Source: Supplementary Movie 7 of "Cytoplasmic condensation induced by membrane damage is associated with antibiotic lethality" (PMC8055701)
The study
The authors follow single E. coli cells under the microscope during treatment with different classes of bactericidal antibiotics, alongside bulk survival assays, to learn what happens to cells downstream of the primary drug target.

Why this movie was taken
It belongs to the tests of whether an antioxidant changes the response to antibiotics. Wild-type E. coli MG1655 were pretreated with 10 mM glutathione, a scavenger of reactive metabolic by-products, and treated with ciprofloxacin, a fluoroquinolone that perturbs DNA replication, at 10x its minimum inhibitory concentration. Growth medium is LB; long-term imaging was done in a microfluidic chip. Single phase-contrast view with no fluorescent marker; cells appear dark on a grey background. The printed clock (hours:minutes:seconds) runs from 00:00:00 to 09:03:00, about 3 min per frame over 182 frames; whether zero is the exact moment of drug addition is not stated. Scale bar 10 µm. No comparison without glutathione is included in this movie.

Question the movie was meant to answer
How do the growth, shape and phase-contrast appearance of glutathione-pretreated cells change, if at all, over hours of ciprofloxacin treatment?

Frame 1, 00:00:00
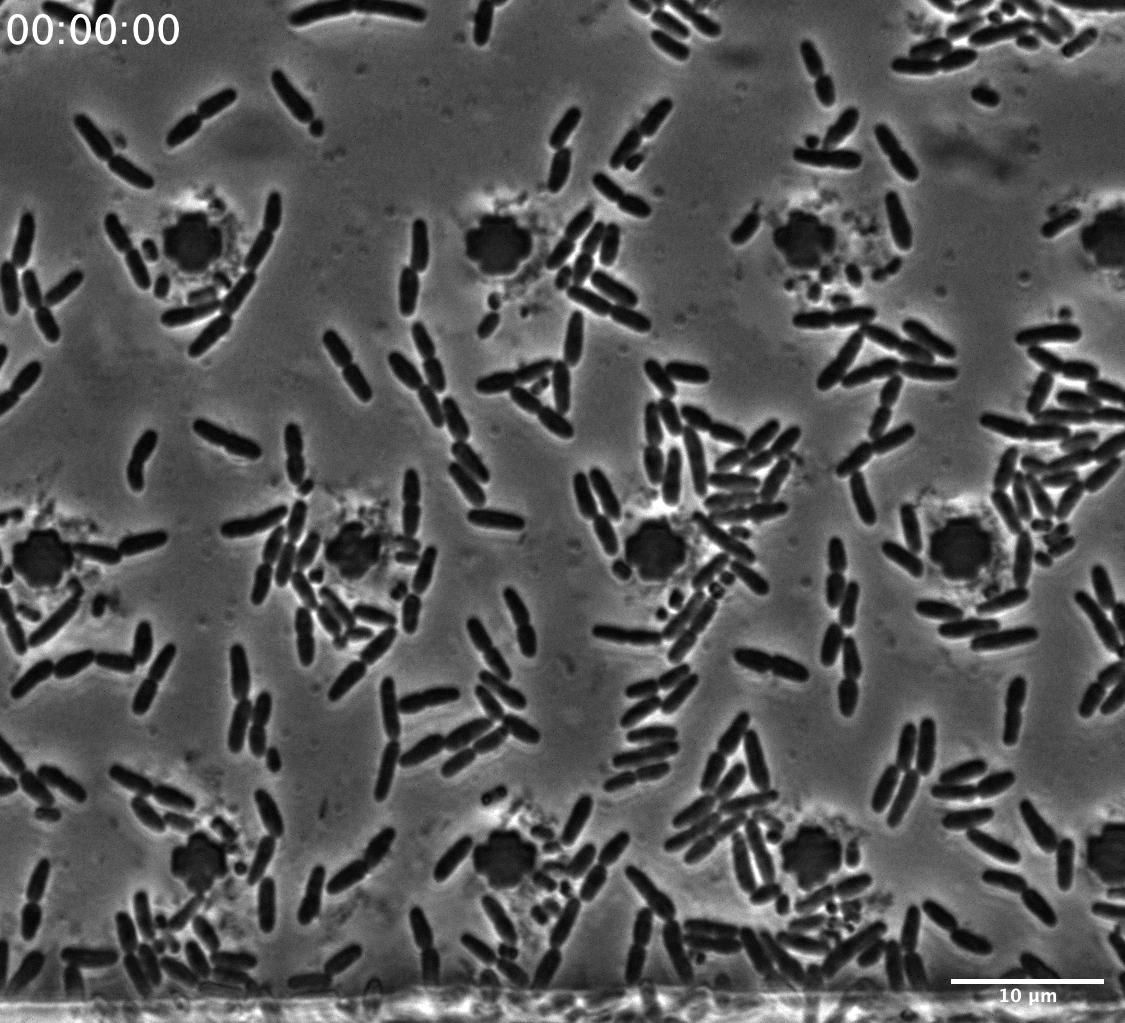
These E. coli are rods that grow by inserting new wall along their sides while they copy the chromosome, then divide when an FtsZ ring directs a septum to be built at midcell. Ciprofloxacin strikes between those steps: it traps DNA gyrase, and to a lesser extent topoisomerase IV, on cut DNA, which stalls replication forks and can produce double-strand breaks. In other work, the resulting SOS response induces SulA, which blocks FtsZ, so cells go on elongating without dividing. Glutathione is here to test whether reactive metabolic by-products contribute to what follows the DNA damage. Without an untreated-antioxidant comparison, this movie can show the course of the response but not how much glutathione alters it.

At clock zero the population looks like a healthy, actively dividing culture. Most cells are short, about 3–5 µm, and many are constricted at midcell or still joined end to end as new sisters, so division was running until very recently. Their cytoplasm is evenly dark, and since phase contrast reports dry-mass density, the envelopes are probably intact and the contents concentrated. No long filaments are evident, so any drug exposure has not yet visibly blocked division. The small round bodies gathered around the chip's pillars are probably minicells or debris.

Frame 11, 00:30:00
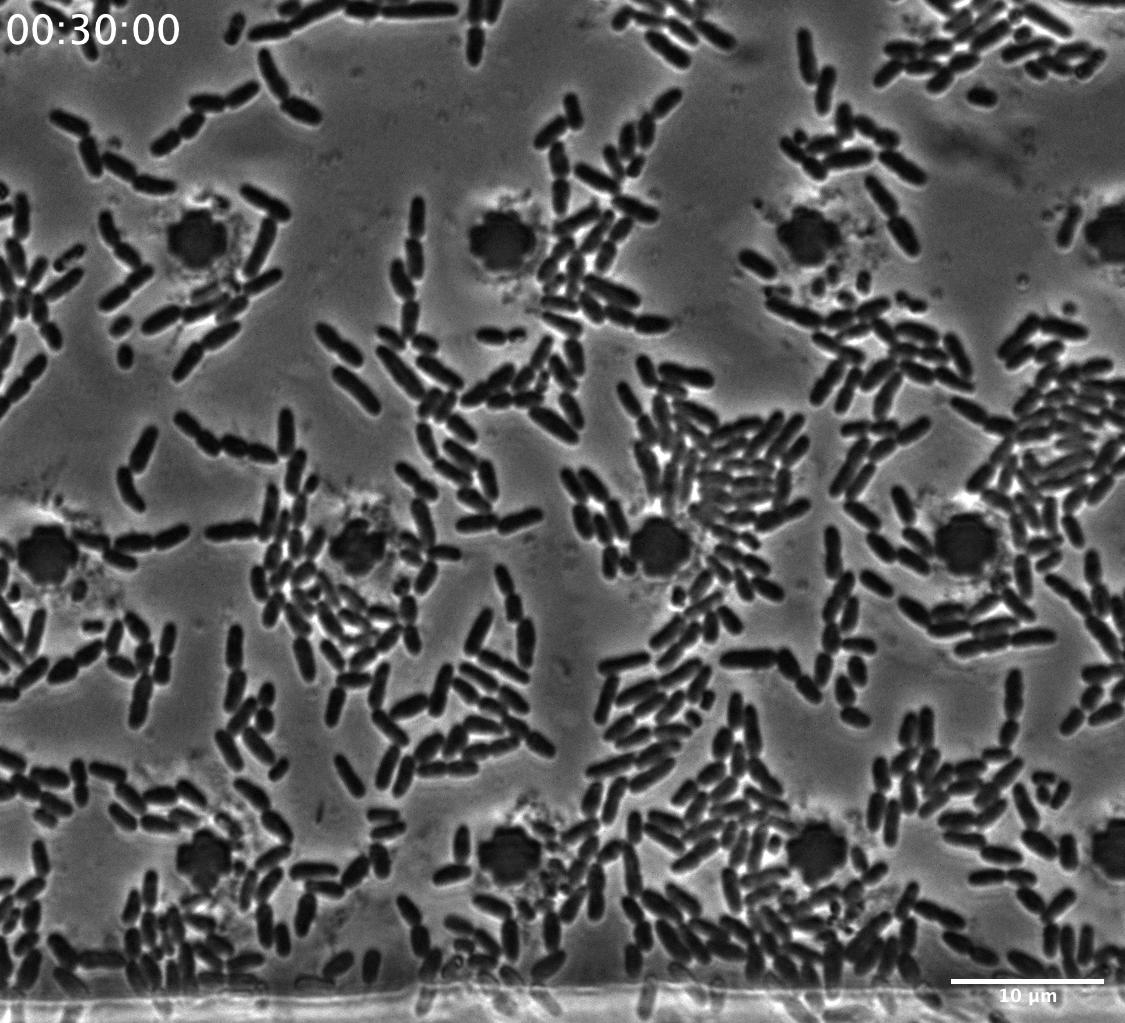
The population is still growing and dividing over this half hour, so ciprofloxacin, if it has reached the cells, has not yet stopped septation. Rods lengthen, pinch at midcell and become short daughters. One isolated constricted pair in the open area elongates, then separates and bends into a short chain, while neighbouring chains kink at their new septa and daughters slide alongside one another. Clusters between the pillars fill in through this local proliferation.

Most cells remain short, many perhaps shorter than at the start, with no general filamentation, so there is no visible sign of an SOS division block. Either the drug has only just arrived, or cells whose chromosomes had already finished replicating are completing committed divisions; the uncertain zero time leaves both open. Isolated cells stay evenly dark, arguing against widespread loss of contents. The paler cells in packed groups probably reflect overlapping phase halos rather than lysis.

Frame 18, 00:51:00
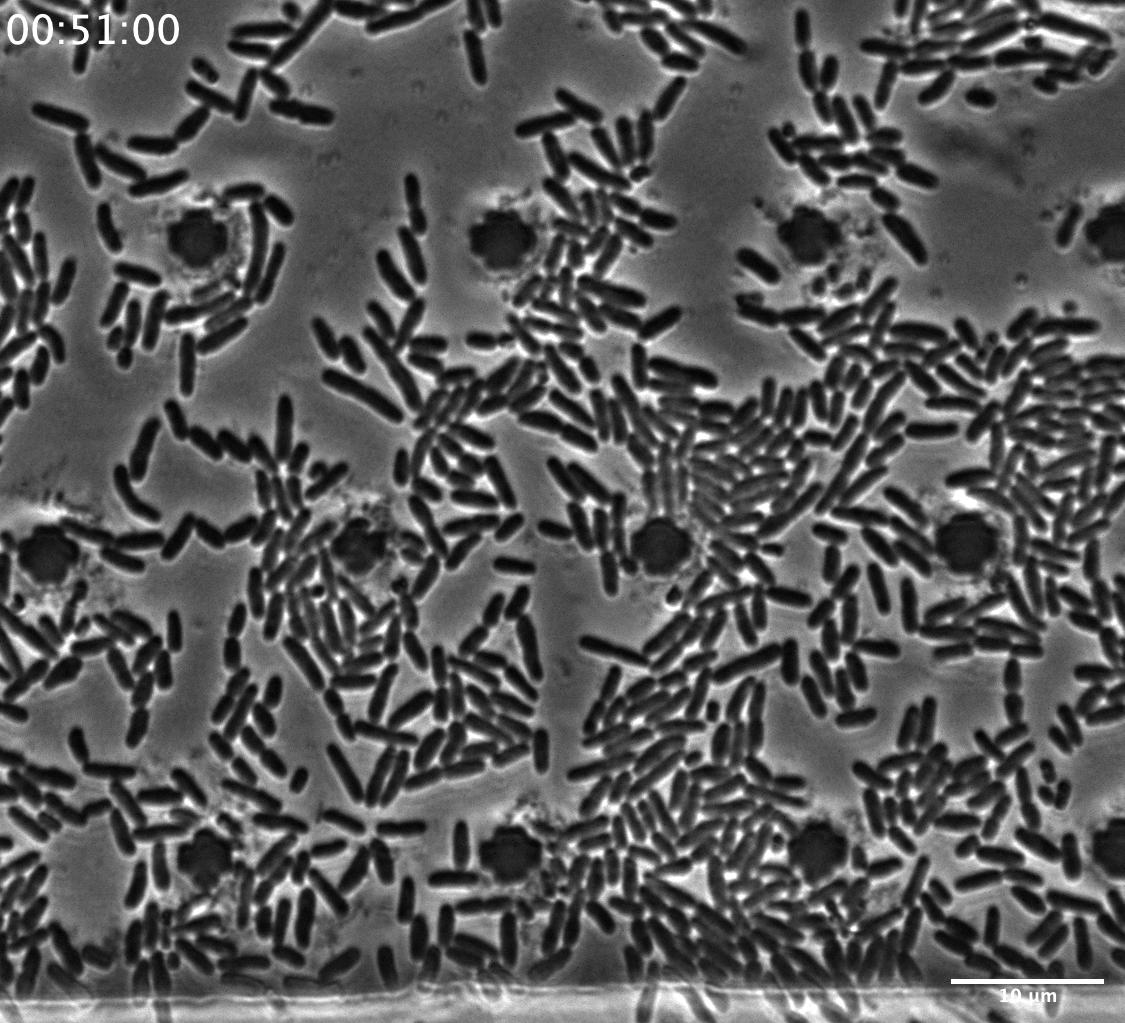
Growth and septation both carry on, but the culture now shows more finishing of divisions than starting of them. Many pairs joined at a constricted midcell at 30 minutes have come apart into separate, smooth-sided rods, and chains break up as sisters slide alongside each other. The added biomass pushes clusters around neighbouring pillars into contact. Cells are displaced at a nearly constant pace through the interval, roughly 0.07 µm per 3 minutes on average, so the rearrangement looks like the steady result of growth rather than a burst of flow.

Fewer rods carry an obvious constriction, which could be the first hint that new FtsZ rings are being held back while committed septa close. A partly synchronous round of division would look the same, and since there is still no general filamentation, an SOS block remains unproven. A few cells hardly grow: one isolated body about 2 µm long near the upper-right edge has kept its length since clock zero, so it is probably dormant or damaged. Isolated rods remain evenly dark, with no sign of widespread lysis.

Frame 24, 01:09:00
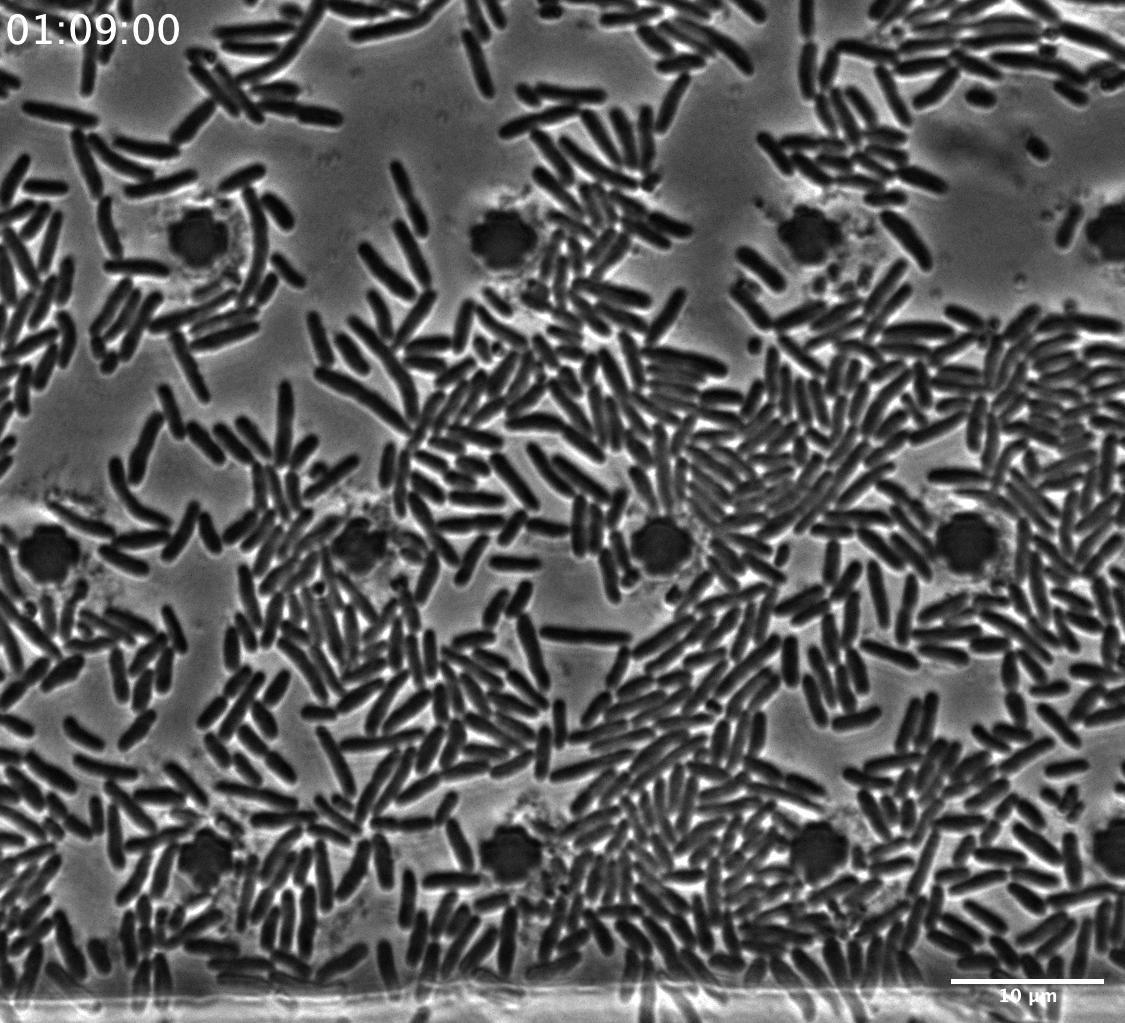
Growth now outpaces division: the cells keep inserting side wall, but new septa have become scarce. The lone rod pointing into the central gap lengthens from about 4.5 to nearly 6 µm without a clear midcell constriction, swinging around its attached end as neighbours push on it. The short rod near it, and an isolated one at the upper left, also lengthen by roughly a quarter to a third while staying smooth-sided. Across the field, rods are longer on average and the clusters spread into the remaining gaps, mostly through steady elongation.

This strengthens the earlier hint that new divisions are being held back, as expected if SulA is now restraining FtsZ after gyrase-linked DNA damage. Yet these lengths still fit ordinary pre-division growth, and some joined pairs persist, so true filamentation is not established. Continued elongation means wall synthesis and metabolism are still working; the cells stay phase-dark, with no evident wave of lysis.

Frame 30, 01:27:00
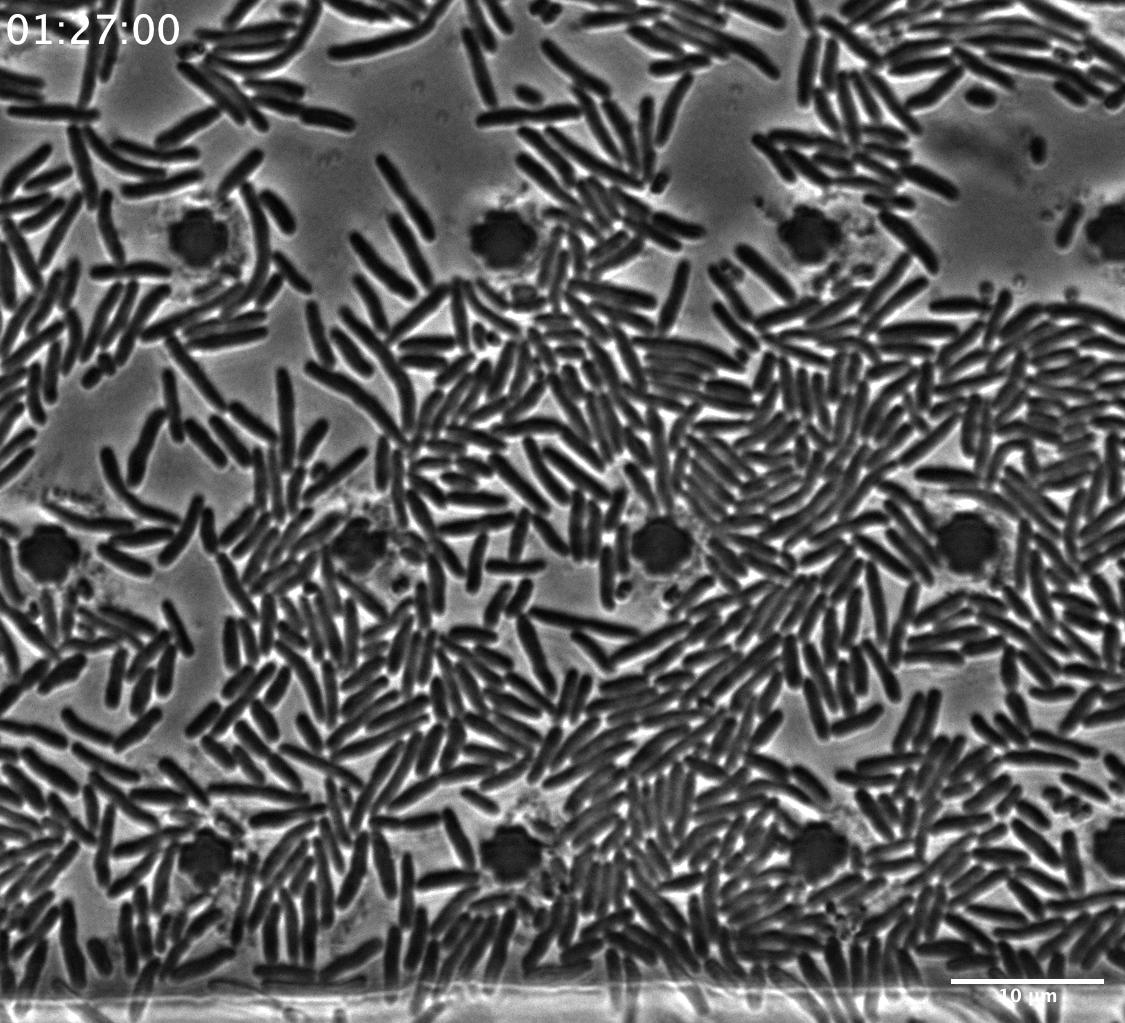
The cells keep building side wall while division lags further behind, so this now looks more like early filamentation than a delay within a normal cell cycle. The lone rod in the central gap grows from nearly 6 to about 7.3 µm, roughly a quarter in 18 minutes, with no clear midcell constriction. It lengthens steadily and then tilts in the last few minutes as its growing neighbours push in. Other isolated rods gain about 15–25% and remain single, although a few joined pairs persist, so septation may not have stopped everywhere.

SulA holding back FtsZ probably explains this, but phase contrast cannot show that, and crowding or nutrient changes might also alter cell length. Elongation shows that wall synthesis, energy supply and turgor still work despite any DNA damage. The short bodies in the open area do not grow, supporting the idea that they are dormant or dead. Isolated rods stay uniformly dark, with no obvious lysis.

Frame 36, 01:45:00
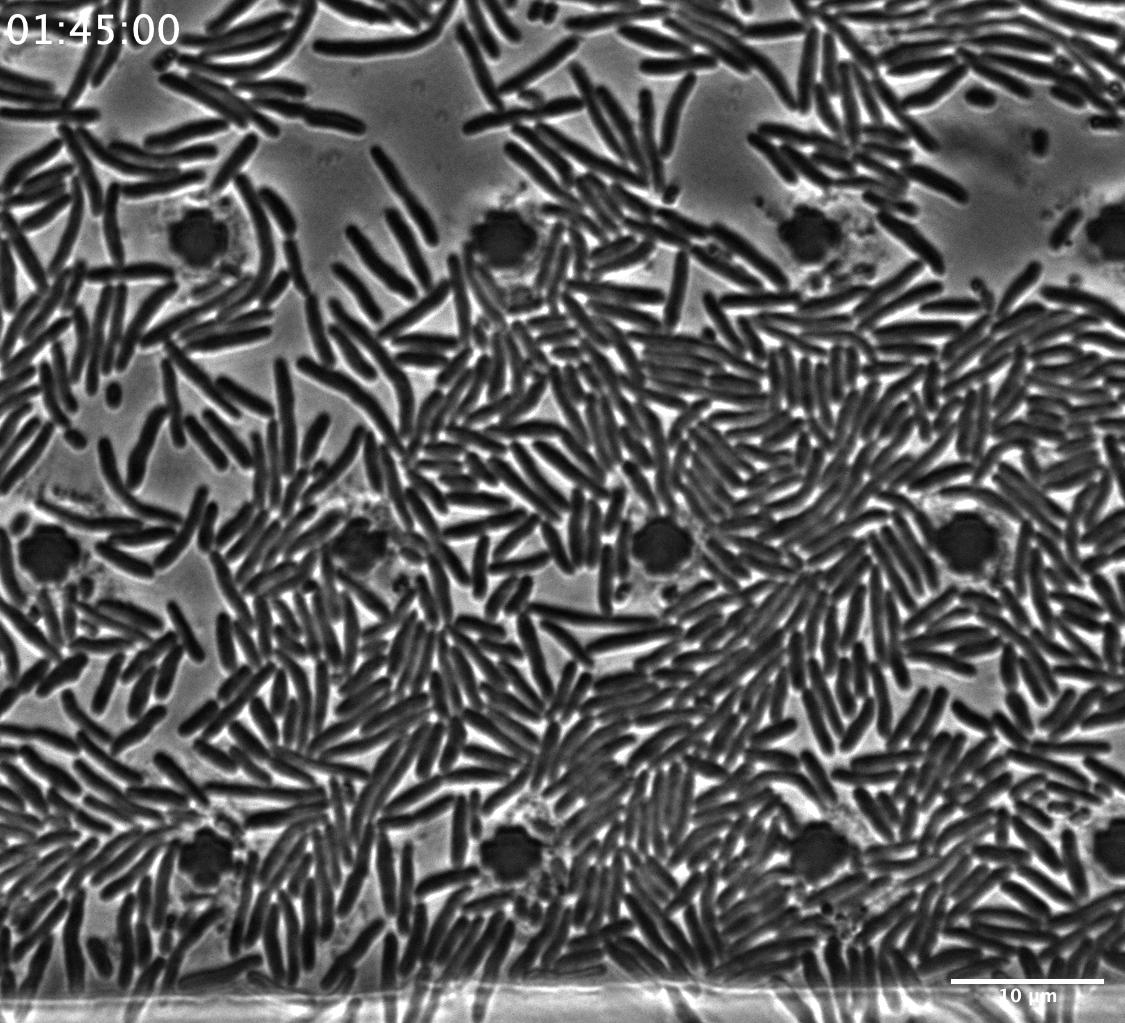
The cells keep lengthening with little sign of new division, but the lengthening may be easing. The lone rod in the central gap grows from about 7.3 to 8.4 µm, roughly 15% against about 25% over the previous 18 minutes, and remains smooth-sided. Isolated rods near the upper pillars gain about 10–15%, also without separating. Wall synthesis is evidently still fuelled, so division is more restrained than growth, consistent with SulA blocking FtsZ. Slower gain could mean that damaged, stalled chromosomes are beginning to limit new protein and wall synthesis, or simply that crowding or local nutrient depletion is taking hold; a few rods cannot settle this.

Packed cells align side by side and displace neighbours as they lengthen, including a short body pushed out into the left-hand open area. A thick, shallowly constricted pair there gains about 7% and stays joined. It is therefore slower than its neighbours but not arrested: its halves go on growing while the septum between them fails to close, the same separation of growth from division in a cell that had already begun to constrict. Isolated rods remain phase-dark, with no clear lysis.

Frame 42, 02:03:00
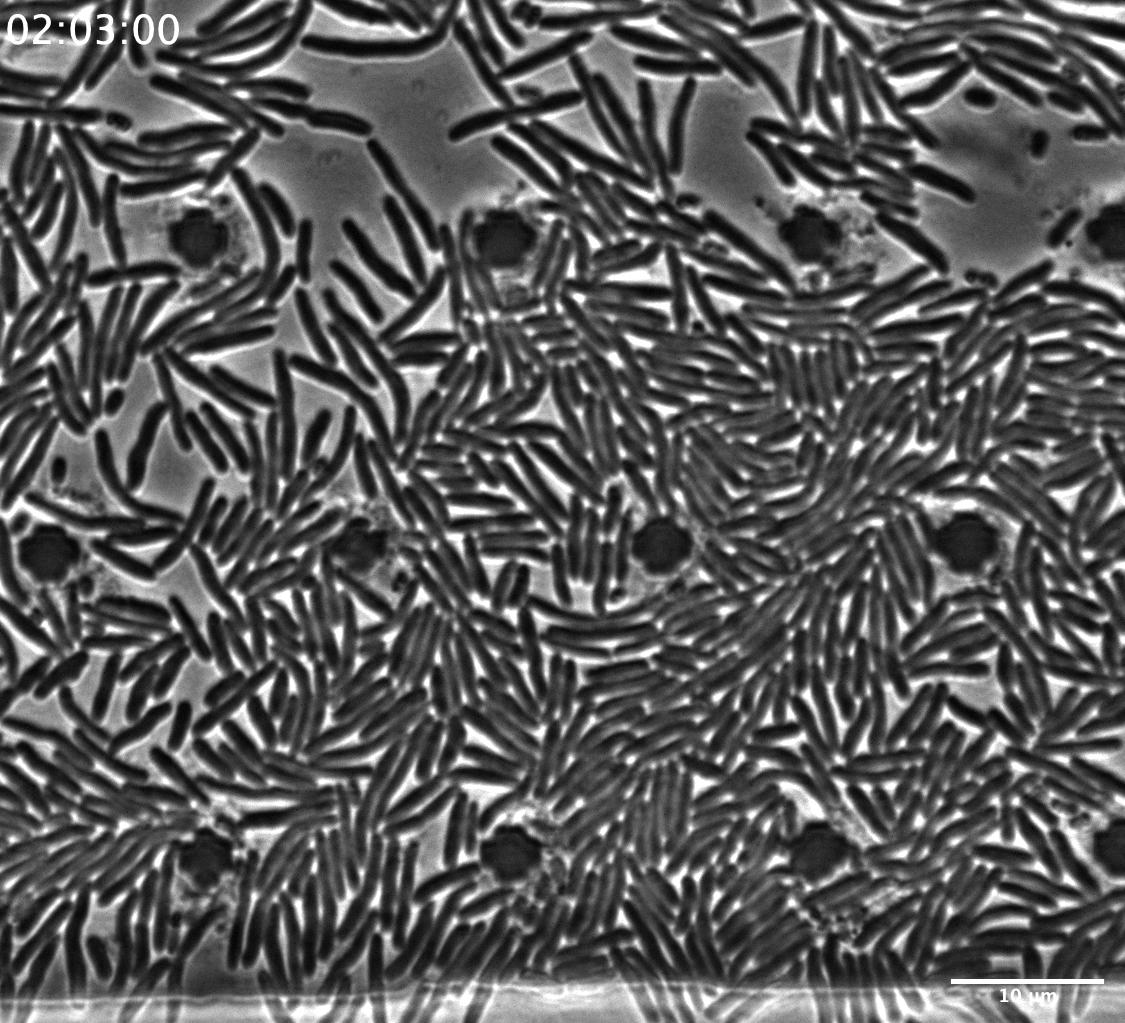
The cells are still inserting side wall, but more slowly, with few clear new divisions. Isolated rods around the upper gap gain only roughly 5–15% over 18 minutes, and most stay smooth-sided. The lone rod of the central gap reaches about 9 µm from 8.4. Probably SulA still holds FtsZ back while damaged chromosomes, crowding or local nutrient limitation slow biomass production; phase contrast cannot separate these.

Division is not fully closed off at its last step: an end-to-end chain near the upper-left pillar comes apart into separate rods by about 01:54, probably sisters whose septum was already built being pulled free as neighbours move. Other joined cells stay together. The constricted pair in the left-hand open area lengthens by about another 5% and still does not separate, so it behaves like the blocked rods rather than like a dead cell.

Growth within the packed groups still generates pressure. Long rods in the gap between the middle pillars fold from a V into a parallel stack, mostly by about 01:54, closing that space around the lone rod. The isolated rods remain phase-dark, so no widespread loss of contents accompanies the slower growth.

